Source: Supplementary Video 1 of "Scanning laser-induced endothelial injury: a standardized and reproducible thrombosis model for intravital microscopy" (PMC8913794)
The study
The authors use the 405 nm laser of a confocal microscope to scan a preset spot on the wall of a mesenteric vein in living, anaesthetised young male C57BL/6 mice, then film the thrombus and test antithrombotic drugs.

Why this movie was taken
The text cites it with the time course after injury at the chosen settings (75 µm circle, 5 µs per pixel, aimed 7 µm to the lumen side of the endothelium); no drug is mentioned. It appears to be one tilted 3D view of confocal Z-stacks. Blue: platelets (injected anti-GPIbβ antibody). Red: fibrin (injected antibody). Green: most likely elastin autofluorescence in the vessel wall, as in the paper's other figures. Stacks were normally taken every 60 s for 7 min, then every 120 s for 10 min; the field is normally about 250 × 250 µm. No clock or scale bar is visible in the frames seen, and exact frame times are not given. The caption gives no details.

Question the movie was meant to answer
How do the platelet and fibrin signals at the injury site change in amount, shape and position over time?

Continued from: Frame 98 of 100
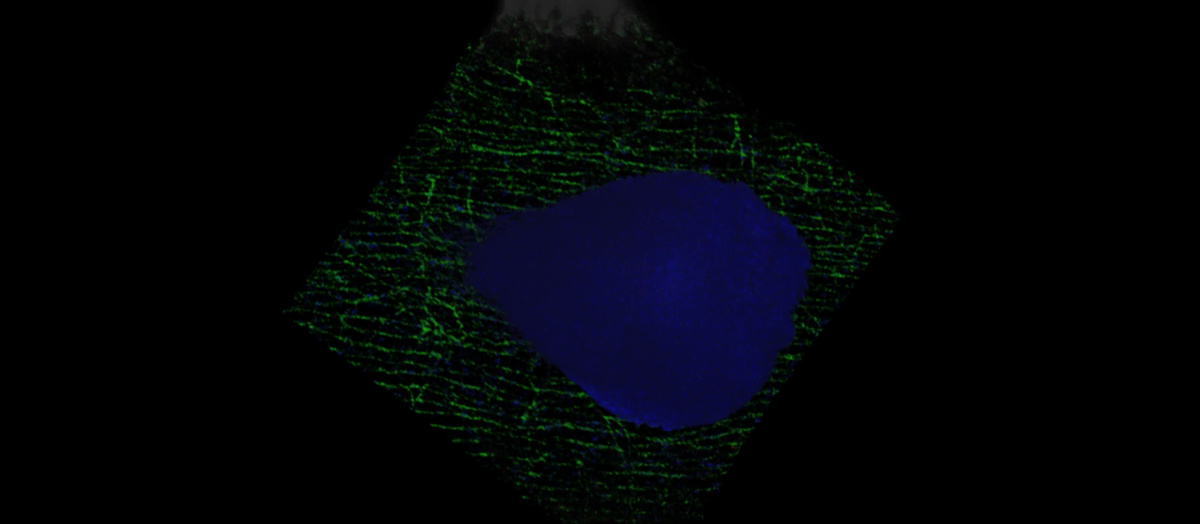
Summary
Laser damage to the vein lining probably exposes adhesive matrix and tissue factor, so platelets stick and recruit one another while thrombin makes fibrin. The movie holds 13 distinct views, the number expected from the usual schedule; if that applies, frames 1–56 are one minute apart per step, frames 56–97 two minutes, about 17 minutes in all.

At frame 1 platelets already form a ragged sheet with a few fibrin deposits beside its inner gaps. By frames 6–22 platelets have closed most gaps and sent out long lobes, and a separate aggregate has appeared on the presumed downstream side. By frame 31 that aggregate has gone, probably embolised, the notches have filled and wall coverage peaks at about twice the starting area. The mass becomes compact by frame 39, then loses coverage to about three quarters of the peak at frame 56. It partly recovers at frame 64 and then stays at roughly 80–86% of the peak while it lengthens into a teardrop. Shear, platelet contraction, fading ADP and fresh adhesion could all contribute. Fibrin is last clearly seen at frame 31. The visible elastin scaffold stays in place without gross tearing.

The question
Partly answered. Platelet position and shape are clear: coverage expands and branches (frames 1–22), peaks and becomes compact (31–39), shrinks (47–56), then elongates in alternating gains and losses (64–98). Platelet amount is only partly answered, because one tilted view gives wall coverage, not thickness or volume, and brightness is not a reliable count.

Fibrin amount is not answered. Visible fibrin roughly doubles by frame 6, falls through frames 14–31 and is undetected from 39, while platelets close over it. A pale haze from an unassigned signal over the mass, strongest around frames 31–39, may also mask faint fibrin. In Supplementary Video 2, probably fibrin near the wall in this model, signal rises over the first eight of 13 time points, forms a bright rim around the target and largely persists. Whether that is this same thrombus is unknown, but it makes burial much likelier than loss here.

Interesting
First, a star-shaped platelet mass becomes a smooth teardrop (frames 22, 47, 64, 98), its length-to-width ratio in this view rising from about 1.06 at frame 56 to 1.3 at frame 97. Shear may trim weakly held platelets while αIIbβ3-linked contraction tightens the rest. The change is certain, the mechanism is not. Track flow and single platelets, with and without myosin inhibition.

Second, outlying platelets disappear while the central mass persists (frames 22–56), suggesting a firmly attached core beneath a looser shell, as in other injury models (PMC7664321). In injured arteries, mice whose β3 integrin cannot be phosphorylated form fragile thrombi that wash away (PMC5576334), so integrin signalling may decide which platelets stay. I am fairly confident about selective loss, less so about its cause. Image P-selectin with GPIbβ, block P2Y12, and look for emboli downstream at faster frame rates.

Third, a dim central patch marks where the early fibrin deposit was covered: it appears at frame 22 in the place of the frame 14 deposit, stays there, shrinks sharply from frame 56 to 72 and is closed by 81. The match in place is clear; its meaning is not. It may be a surface hollow that filled slowly, poor antibody access, or fully activated platelets, since in another mesenteric laser model fibrin and phosphatidylserine-exposing platelets are confined to the thrombus centre (PMC4373877). Examine cross-sections of the original stacks and stain for annexin V and fibrin.

